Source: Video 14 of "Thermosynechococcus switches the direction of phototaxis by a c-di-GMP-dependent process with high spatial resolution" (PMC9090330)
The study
The authors film live cells on glass at their growth temperature, shine coloured light on them from the side, and test how light colour, photoreceptors, a second messenger and type IV pili affect movement.

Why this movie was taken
It is one of a set of close-up examples of how cells are oriented and move under combined lateral light. Wild-type cells, 45°C, with green and blue light together from the right side. There is no fluorescent marker; cells appear as dark rods on grey, probably imaged with near-infrared light as in the paper's other cell-movement recordings. Single panel. The printed clock runs from 00:00 to 00:59, read as minutes:seconds (about 1 s per frame). The caption gives the area as 171 × 44 µm, which does not fit the 4:3 frame, so the scale is uncertain.

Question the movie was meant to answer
How is a single cell oriented and attached to the glass under this light, and does it move, and in which direction?

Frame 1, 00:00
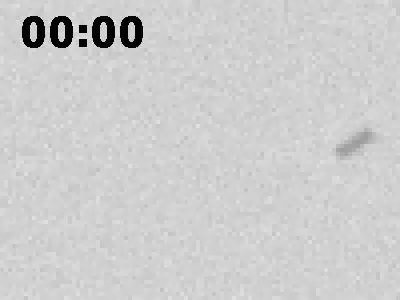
The system is a single rod of *Thermosynechococcus vulcanus*, a photosynthetic bacterium that crawls over glass instead of swimming. Its motors are type IV pili, thin filaments that extend, stick to the surface and retract, hauling the cell along. In this species they emerge mainly at the two poles (PMC12288463), so the cell must decide which pole, and which side of it, pulls. The pili are far too thin to see here, and only body position and posture can report their work.

Photoreceptors set that decision. From other work, blue/green-sensing cyanobacteriochromes such as SesA make cyclic di-GMP under blue light (PMC5871770), a second messenger that often curbs motility and favours attachment. Lateral green light gives the cell a direction, and the added blue probably changes how the cell answers it. The movie asks whether this cell then approaches the light, retreats or stays put, and in which posture.

At the start the cell is alone in view, so no visible neighbour can tow it. Its long, evenly pale profile shows that it lies nearly flat along the glass, its long axis about 30° off the incoming light, neither pointing straight at the source nor broadside to it. One frame cannot show whether the pili are pulling.

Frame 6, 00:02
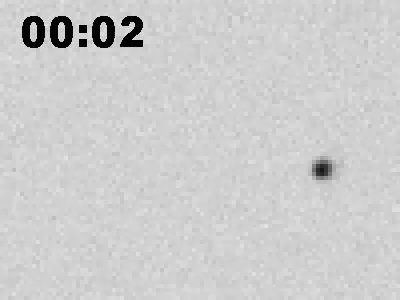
The cell has gone from lying along the glass to standing on one pole. It first swivelled within about a second, turning its long axis more broadside to the light. Over the next second its elongated profile collapsed into a compact, much darker spot, as expected for a rod seen end-on, with more absorbing cell along the viewing path. Shrinkage or division could not do this so fast.

The upright cell sits just beyond where its pole farther from the light had been, so it has shifted roughly a cell length, partly away from the source. Probably the pili at that pole gripped and retracted, dragging it and tipping the body up while the other pole let go; elsewhere, pili retract at micrometres per second, fast enough for this. Brownian tumbling of a loosely tethered cell could also contribute. Rod-shaped cyanobacteria are known to walk upright on a single pole, a gait that gives less directional persistence than crawling flat (PMC12288463), so this posture is a working mode and not necessarily detachment. One step cannot establish negative phototaxis.

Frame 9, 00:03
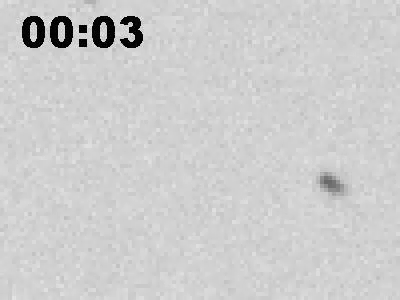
The cell did not stay fully upright: within about a second it leaned partly over, and its compact, dark end-on spot became a somewhat paler, short oval, still much darker and shorter than the rod lying flat. It leans oblique to the light, its fainter end toward the source, so that end is probably the raised one.

The pole farther from the light lies close to the spot where the cell stood, displaced by less than a cell width. That pole was probably the foothold, and the body hinged over it while the grip slipped or was remade. The cell's centre moved mostly sideways to the beam and slightly toward the source, weakening any reading of the earlier step as the start of a retreat.

Pili at the raised pole may have caught the glass and pulled it down part-way, or pili holding the cell upright may have eased, leaving Brownian motion to tilt it. Either way, attachment is being adjusted within seconds, too fast to need new proteins.

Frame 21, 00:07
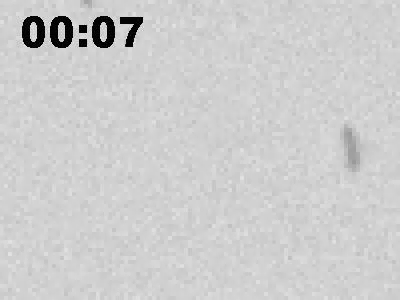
The cell keeps switching between standing and lying without settling in either posture. It went from its lean back to a full stand at 00:04, becoming compact and dark close to the pole farther from the light, and was still upright at 00:05. By 00:06 it was down, and by 00:07 it had swung a further 45° until nearly broadside to the light, its long, evenly pale profile showing it almost parallel to the glass.

As it toppled the grip was soon lost. At 00:06 the nearer pole lay about a cell width from where the cell had stood; by 00:07 both poles were more than a cell length away. Probably pili at one pole hold the cell upright, then let go while others catch, though Brownian motion of a loosely tethered rod could produce much of the swivelling.

The cell edged more than half a length away from the light while upright, then moved about one cell length toward it when down. The net shift is mainly sideways and about half a length toward the source: movement without clear phototaxis so far.

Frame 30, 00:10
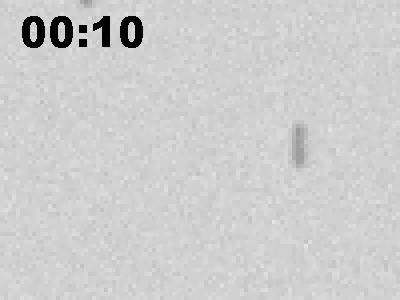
The cell has stayed down on the glass and is now moving away from the light, travelling sideways with its long axis nearly broadside to the beam. It covered slightly more than a cell length in three seconds, with no return to the compact end-on posture. Another dark object at the field edge stayed put, so this is not stage drift.

The two poles did not move in step. By 00:08 one pole had swung well ahead, away from the source; over the next second the other partly caught up while the leader barely moved; by 00:10 both had advanced together. Pili probably pull at both poles, from the side facing away from the light, with uneven grip turning the rod. Such travel at right angles to the long axis, with pili extended asymmetrically from both poles at once, is known in this species (PMC12288463). Brownian motion fits this one-way run less well than the earlier swivelling, though local flow remains possible.

The run mostly regains the ground lost toward the light after 00:05, leaving the cell only slightly beyond where it then stood. It is consistent with negative phototaxis, but is not yet a clear net retreat.

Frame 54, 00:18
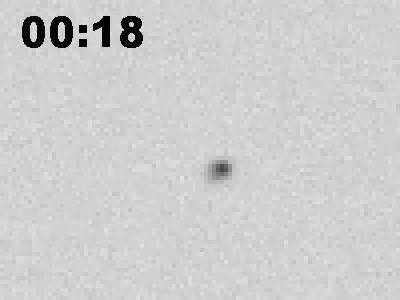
The cell's sideways retreat stalled, then gave way to two stands on one pole, the second well away from the light. It gained about a quarter of a length by 00:11 and lost it again by 00:12, still broadside. By 00:13 it had collapsed into a compact, very dark spot almost exactly over one of its former poles. That pole had probably kept its grip while the body swung up over it, so this stand brought no retreat.

By 00:14 it had tipped down and away from the light, its near pole about a cell width from the stand, and it then lay obliquely until 00:16, flattening and moving more sideways than away. At 00:17 it was shorter and darker, partly reared, and by 00:18 it is compact and dark, seen nearly end-on, almost a cell length beyond where its pole farther from the light had been at 00:16. Pili at that pole probably gripped ahead and pulled while the other pole lifted. A faint fringe suggests that the body still leans.

The cell ends almost two cell lengths farther from the light than at 00:10, most of it gained from 00:16. Such intermittent retreat fits negative phototaxis, but Brownian motion or flow could contribute, especially as the object used to exclude drift has disappeared from view.

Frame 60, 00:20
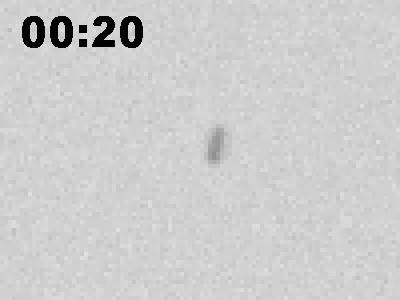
The cell came down from its upright stance and lay nearly broadside to the light, another brief stand that did not settle. By 00:19 its compact, dark end-on spot had become a paler, elongated profile, with its nearer pole just outside the place where it had stood. The foothold therefore slipped or was released. The cell also fell away from the side on which the faint fringe lay. If that fringe was the leaning body, the lean did not simply carry on into the fall, so a pull by pili or Brownian motion probably swung it over.

By 00:20 the pole nearer the old foothold had swung away from the light while the other moved less, turning the rod roughly 10–15° from broadside. Its slightly longer, paler profile suggests it now lies flatter. Uneven pilus grip could do this, but so could a loosely held rod pivoting passively.

The net shift was mainly sideways to the beam, with only a small gain away from the light, so this interval adds little support for negative phototaxis.

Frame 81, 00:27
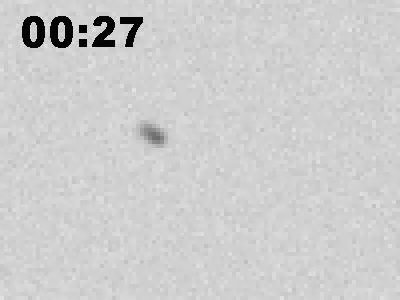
The cell first moved toward the light, then reversed, stood up on one pole and came down on the far side, making its largest gain away from the light so far. By 00:21 it had swung roughly 50° out of its near-broadside pose, and at 00:22 it lay along the beam, long and pale, so probably flat. It advanced about half a cell length lightward by 00:23, then retreated more than two cell lengths by 00:27, ending about one and a half farther from the light than at 00:20.

At 00:24–00:25 the pole away from the light led, so pili there were probably pulling; retreat does not require the broadside posture seen at 00:10. The profile shortened and darkened at 00:25, and at 00:26 the cell stood fully on end, about half a cell length beyond that leading pole. By 00:27 it had leaned over away from the light, its darker end, now on the lightward side, lying close to where it had stood. The leading pole thus probably became the foothold, and the body swung up and over it to land farther from the source, one pole-over-pole step.

The run strengthens negative phototaxis, but the lightward excursion shows weak bias, and Brownian motion or flow remains possible.

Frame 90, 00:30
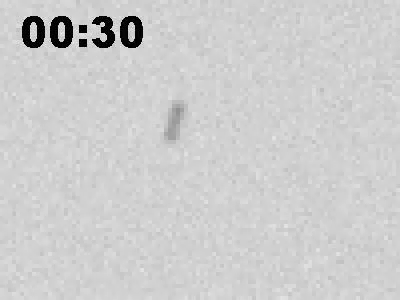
The cell has stopped retreating and is pivoting about one pole while settling onto the glass. Between 00:27 and 00:29 its short, dark profile grew longer and paler, as expected when a partly reared rod tips down. Meanwhile its axis swung about 70° in the plane of the glass, passing through broadside between 00:29 and 00:30. The pole that faced the light at 00:27 stayed within roughly a cell width, while the other swept around it and is now slightly nearer the source. This supports the darker end at 00:27 being the foothold, one that held, unlike the topple after 00:05, when the grip was lost within two seconds.

Pili at that pole probably kept their grip while the free pole was pulled sideways by its own pili or swung passively by Brownian motion. The cell's centre ended just over half a cell length nearer the light, but mostly by rotation rather than crawling. This is neither more retreat nor good evidence of positive phototaxis.

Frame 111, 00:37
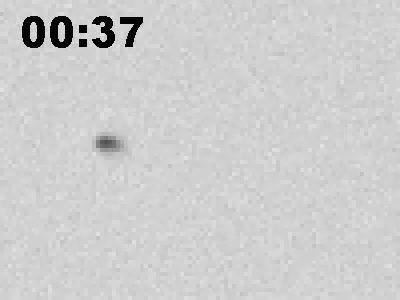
The cell has resumed its retreat, after what proved only a pause at 00:30, and has reared up again. From 00:30 to 00:32 the pole nearer the light stayed almost still while the other swung away from the source, turning the rod about 40° toward the beam. The swinging pole is the one that had served as foothold before 00:30, so the two poles appear to have swapped roles. By 00:33 the rear pole had caught up; then the cell lay oblique and crept little until 00:35.

By 00:36 the cell had risen steeply, short and dark, within a cell width of its pole farther from the light, so that pole was probably the foothold. At 00:37 it was still steep, but its darker end, probably the base, had moved farther from the light and its lean had swung about 50° to lie near the beam axis, the fainter, raised end toward the source. Pili at the base probably catch the glass ahead and drag it while the body stays up, as in the upright walking known in rod-shaped cyanobacteria (PMC12288463).

The net retreat is about one and a half cell lengths, roughly two-fifths of it after 00:35. These repeated gains favour negative phototaxis, though flow or Brownian motion could still contribute.

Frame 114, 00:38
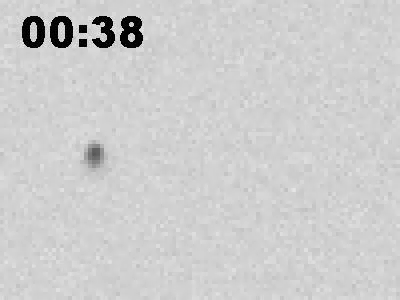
The cell keeps its steep, reared posture and steps its base farther from the light, without quite reaching a full stand. Its profile is slightly more compact than at 00:37 but no darker, and paler than in the end-on stands, so the body still leans. What elongation remains lies roughly broadside to the light instead of along the beam, so the lean has swung by close to a right angle.

The cell stands about a cell width from its darker end at 00:37, displaced both away from the light and sideways. That end was probably the foothold, but its grip slid or was remade rather than acting as a fixed pivot. Pili at the lower pole may be catching the glass on different sides and pulling the base along, while the raised pole swings freely; Brownian motion could supply much of that swing.

The cell's centre gained somewhat less than half a cell length away from the light, partly because the raised body swung round over its base. This adds only slightly to the case for negative phototaxis.

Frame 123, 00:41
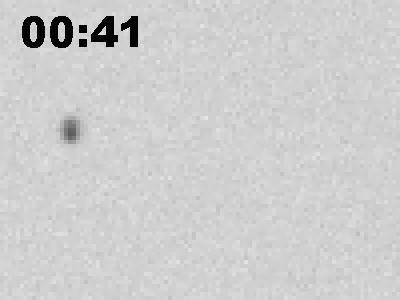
The cell has gone through a full cycle of tipping down, realigning and rearing again, gaining ground away from the light only in the last step. By 00:39 it had tipped down obliquely, mostly sideways to the beam, with its centre slightly nearer the source. Its pole farther from the light lay within about a cell width of the old standing place, so that pole was probably the foothold, held by a loose grip.

By 00:40 the other pole had swung about 25–30°, bringing the rod almost along the beam; the longer, paler profile indicates a flatter posture. Within the next second it reared into a compact, dark spot a little under half a cell length beyond its far pole. Pili there probably reached ahead, retracted and lifted the body, as proposed for 00:02 and 00:18.

The net retreat is just over half a cell length, with a similar sideways shift. Several advances have come with rearing, which fits pilus pulling better than steady flow alone, though Brownian motion could still supply the swings.

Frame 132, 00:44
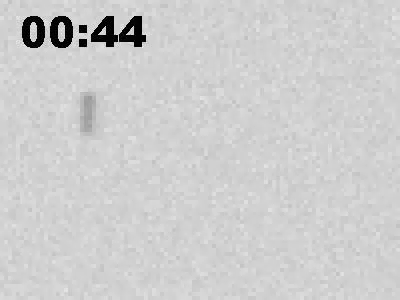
The cell completes its stand, topples, then shifts sideways toward the light, undoing more than half of the retreat credited at 00:41. By 00:42 its profile is rounder and darker, so it was still rising at 00:41 and stood most nearly on end a second later.

By 00:43 it lay broadside to the light, with its darker pole within about a cell width of the standing place. That pole was probably the foothold, still partly holding while the body tipped over it.

By 00:44 the foothold had given way: both poles had moved lightward together by just over half a cell length, with almost no turning, and the longer, paler profile suggests a flatter posture. Pili at both poles may have pulled from the lightward side, but Brownian drift of a briefly released cell is also plausible. This reversal argues against steady flow away from the source as the sole driver, and shows that any negative phototaxis is a weak bias, not a fixed heading.

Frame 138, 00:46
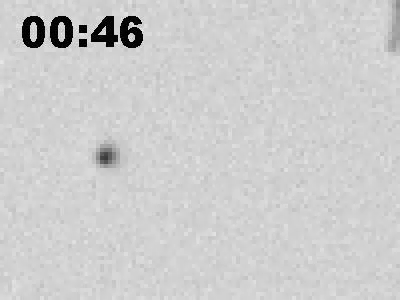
The cell crept toward the light again, then reared onto one pole, this time by pulling sideways to the beam. By 00:45 both poles had shifted together by about half a cell length, lightward and sideways, with the rod still pale and nearly broadside. By 00:46 it was a compact, dark end-on spot about a cell width beyond one former pole, along the rod's own axis. Pili at that pole probably gripped ahead, retracted and lifted the body, as proposed for earlier stands. Because this stand gained no distance from the source, rearing seems to follow whichever pole pulls and is not in itself a sign of retreat, which qualifies the pairing noted at 00:41.

The cell is now almost half a cell length nearer the light, erasing what remained of the 00:41 gain. A second rod, probably another cell, appeared at the lightward edge by 00:45, some seven cell lengths away, probably too far to tow this one. It edged slightly inward by 00:46, but too little of it shows to judge its heading.

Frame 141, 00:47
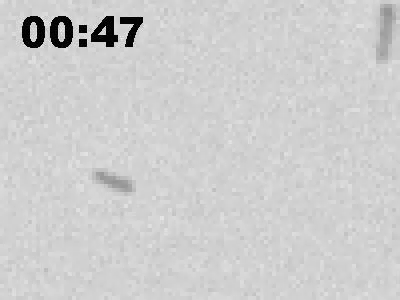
The cell has toppled from its stand and lost its foothold, because neither pole now lies where it stood. Within about a second the compact, dark end-on spot became a long, pale rod, probably almost flat, only about 20° off the beam axis. Its nearer pole is roughly half a cell length from the old standing place, too far for a simple hinge. Pili at the base probably let go while others pulled the body sideways to the beam, though Brownian motion of the freed cell could also do this. The centre shifted mostly sideways and slightly toward the light, so the lightward excursion continues weakly.

The second object is now fully in view and is clearly another rod, nearly broadside to the light. It edged away from the source by about a quarter of the first cell's length. The two cells moved oppositely along the beam, arguing against shared flow or stage drift in that direction, but both shifted to the same side, so a sideways current remains possible.

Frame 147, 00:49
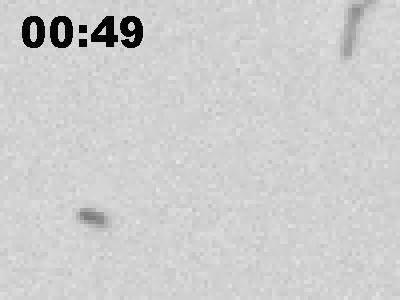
The cell has turned in place, then shifted sideways and away from the light while partly rearing, ending the lightward excursion. By 00:48 it had pivoted about 45° through the beam axis around its middle. Its poles moved oppositely by similar amounts, so neither was a fixed foothold; Brownian rotation of a loosely held rod, or pili pulling oppositely at the two poles, could do this.

By 00:49 it had moved almost a cell length, mostly sideways, and become shorter and darker. Pili at the darker pole, farther from the light, probably gripped the glass while the other lifted. The net retreat is about half a cell length.

The neighbour retreated by most of the first cell's length. This fits shared negative phototaxis, but also flow. Their unequal steps and differing sideways paths argue against uniform drift and weaken the sideways current considered at 00:47. A short segment now projects lightward from the neighbour's outer pole, perhaps another cell touching it or a sister still attached.

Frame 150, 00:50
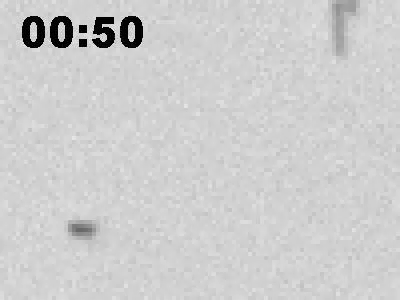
The cell continues its retreat and rears further, so the partial lift at 00:49 was still in progress. Its profile has become slightly shorter and darker, yet it remains elongated, so the body is steep but not fully on end. The rod has turned about 10° to lie close to the beam axis, and both poles moved away from the light and sideways, the farther one more. That pole, taken as the foothold at 00:49, therefore did not stay anchored. Pili there probably keep catching ahead and retracting, dragging the base while the other pole trails, although a loosely held rod could also drift this way.

The neighbour retreated by a similar small amount, but swung to broadside around its inner pole and barely moved sideways. This fits a shared negative phototactic bias and again argues against uniform flow, though not against a weak current along the beam. The projecting segment moved with the neighbour's outer pole while their angle changed, supporting contact or a flexible link between two cells.

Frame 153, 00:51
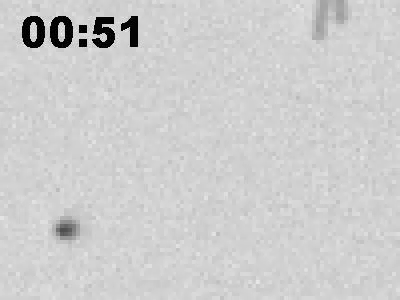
The cell has finished rearing and now stands nearly on end, so the lift seen at 00:49 and 00:50 was one continuous rise. Its elongated profile has collapsed into a rounder, darker spot centred very close to where its pole farther from the light had been. That pole probably held this time, with its pili retracting to bring the base down against the glass while the other pole swung up. A slightly oblong outline leaves room for a small lean. The cell's centre moved away from the source by roughly a third of a cell length with almost no sideways shift, but tipping up over the far pole explains most of that, so it adds little evidence of crawling.

The neighbour also retreated, by a similar small distance, while shifting sideways out of the field, again unlike uniform drift. Its projecting segment, previously at about a right angle, now lies nearly parallel beside it with a gap between them. This favours two separate rods, either hinged together outside the field or only touching earlier.

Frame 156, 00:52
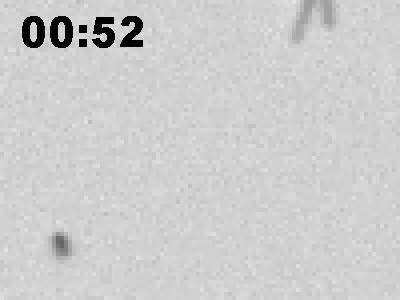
The cell is still raised but leaning: its rounded, dark spot has become slightly paler, narrower and more elongated, more nearly broadside than along the beam. The profile is still short, so the body is steep rather than flat. Its darker pole lies within about a cell width of the standing place. That pole was probably the foothold, slipping or re-gripping as the other pole leaned away from it. The centre moved almost half a cell length, mostly sideways and only slightly away from the light. Pili catching to one side could cause this, as could Brownian swaying of a loosely held cell.

The two neighbouring rods retreated farther while splaying from nearly parallel to a V that narrows toward the field edge. Moving together while their angle changes favours the hinge option at 00:51, perhaps sisters not fully separated, though the junction is not clearly visible. Both they and the single cell shifted away from the light, consistent with negative phototaxis, but a weak current remains possible.

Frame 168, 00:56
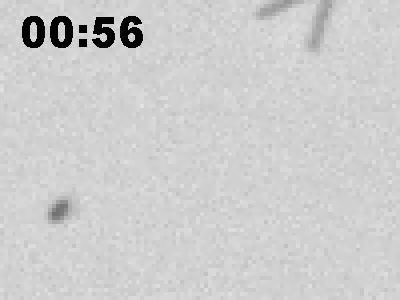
The cell straightens up, comes down away from the light, then gives the gain back, so its postures still alternate without a settled heading. It is round and darkest at 00:53, still standing. By 00:54 it leans, its base slightly farther from the light. By 00:55 it lies obliquely, long and pale, with its lightward pole close to the darker end seen at 00:54. That pole was probably the foothold over which it toppled.

By 00:56 the cell has jumped about a cell length, mostly sideways and partly lightward, becoming shorter and darker. Pili at the lightward pole probably pulled and lifted it, though Brownian motion could contribute. The roughly half-length retreat is cancelled, leaving mainly a sideways shift.

The neighbouring rods narrow their V by 00:54, then open it widely, supporting a flexible junction, still out of view. During the single cell's lightward jump, one rod swings away from the light while the other's free pole barely moves, arguing against a uniform current.

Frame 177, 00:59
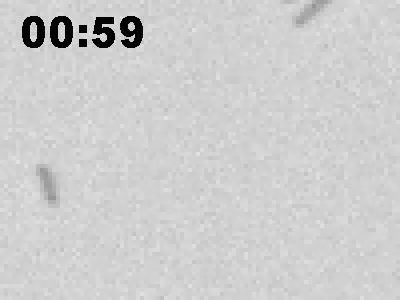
The cell has come down from its partial rear-up and is moving away from the light again. By 00:57 its short, dark profile had become long and pale, with its near pole where the lightward end had been at 00:56. That supports the lightward pole as the foothold over which it toppled, mostly sideways and slightly toward the source. By 00:58 it had swung about 25–30° through broadside: one pole moved well away from the light while the other followed less, as uneven pilus grip or passive pivoting could produce. It crept slightly farther by 00:59, for a net retreat of about a third of a cell length.

The neighbour moved oppositely along the beam during both the topple and the final second, again arguing against uniform flow.

Over the minute, the cell retreated several lengths with frequent reversals, alternating between standing and lying at varied angles. This favours weakly biased negative phototaxis through transient polar grips, probably pilus-driven; the movie cannot test the pili, cyclic di-GMP or the need for blue light.

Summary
*Thermosynechococcus vulcanus* crawls over glass by extending, attaching and retracting type IV pili, which in this species emerge mainly at the poles (PMC12288463); the pili are not visible here. In other work, photoreceptors set which side of the cell pulls, and blue light makes SesA produce cyclic di-GMP (PMC5871770), which often curbs motility.

Here one cell alternated between lying on the glass and standing on a pole, often within a second. It was upright or nearly so at 00:02, 00:04–00:05, 00:13, 00:18, 00:26, 00:42, 00:46, 00:51 and 00:53, and steep at 00:36–00:38 and 00:41. It came down between stands, sometimes over its foothold and sometimes after losing it. Retreat from the light came in bursts, notably at 00:16–00:18, 00:23–00:27 and 00:30–00:38. Excursions toward the light interrupted it, as at 00:05–00:07, 00:20–00:23, 00:43–00:47 and 00:55–00:57. Over the minute the cell retreated about seven cell lengths along a path of about 26, with a net sideways shift of only about one. Pili gripping and letting go at either pole probably produced the steps, with Brownian motion adding swings. In a companion movie under green light alone, cells lacking the pilus-extension motor PilB shift by less than a tenth of a length in four seconds and do not drift, so passive motion alone is unlikely to explain steps of up to a cell length per second.

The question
The movie answers this partly. The cell moved, and its net direction was away from the light: compare 00:00, 00:18, 00:38 and 00:59. It kept no fixed orientation, lying oblique (00:00), along the beam (00:22) or nearly broadside (00:10, 00:44), and repeatedly standing on end (00:02, 00:13, 00:26). Attachment was therefore transient and often polar, judged from posture because contact with the glass is not seen. Negative phototaxis is the best reading, and wild-type cells under the same two colours in a companion movie also shift on average away from the source. A weak current along the beam could add to the retreat, although the neighbour's opposite movements argue against uniform flow. One cell, without darkness or green light alone, cannot show that blue light caused the retreat.

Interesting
First, standing is probably part of locomotion: rod-shaped cyanobacteria can walk upright on one pole, with less directional persistence (PMC12288463). Some stands arose beyond a former pole (00:02, 00:18, 00:26), as if pili gripped ahead and lifted the body. Others rose over a pole that held (00:13) or shifted sideways (00:46) and brought no retreat. In the companion movie of a longer rod that stayed flat, net displacement was about 0.6 of the path, against about 0.3 here. Confidence is moderate, with one cell of each. Labelled pili filmed with faster side-view or interference imaging, alongside retraction-motor mutants, could test this.

Second, the body seemed to swing up and over its leading pole (00:25–00:27), that pole then held as a pivot until 00:30, and the other pole took over as foothold by 00:32. Either pole may be able to pull, with net retreat coming from biased choices and not a fixed leading end. Confidence is low to moderate, because poles can be confused during stands. Marking one pole and tracking many cells would show whether light biases pole choice or run length.

Third, the neighbouring rods retreated together while their angle changed (00:49–00:56), suggesting flexibly joined sisters that must coordinate two sets of pili. Confidence is low, because the junction left the field. A wider view with membrane labelling could test the connection and compare pairs with single cells.

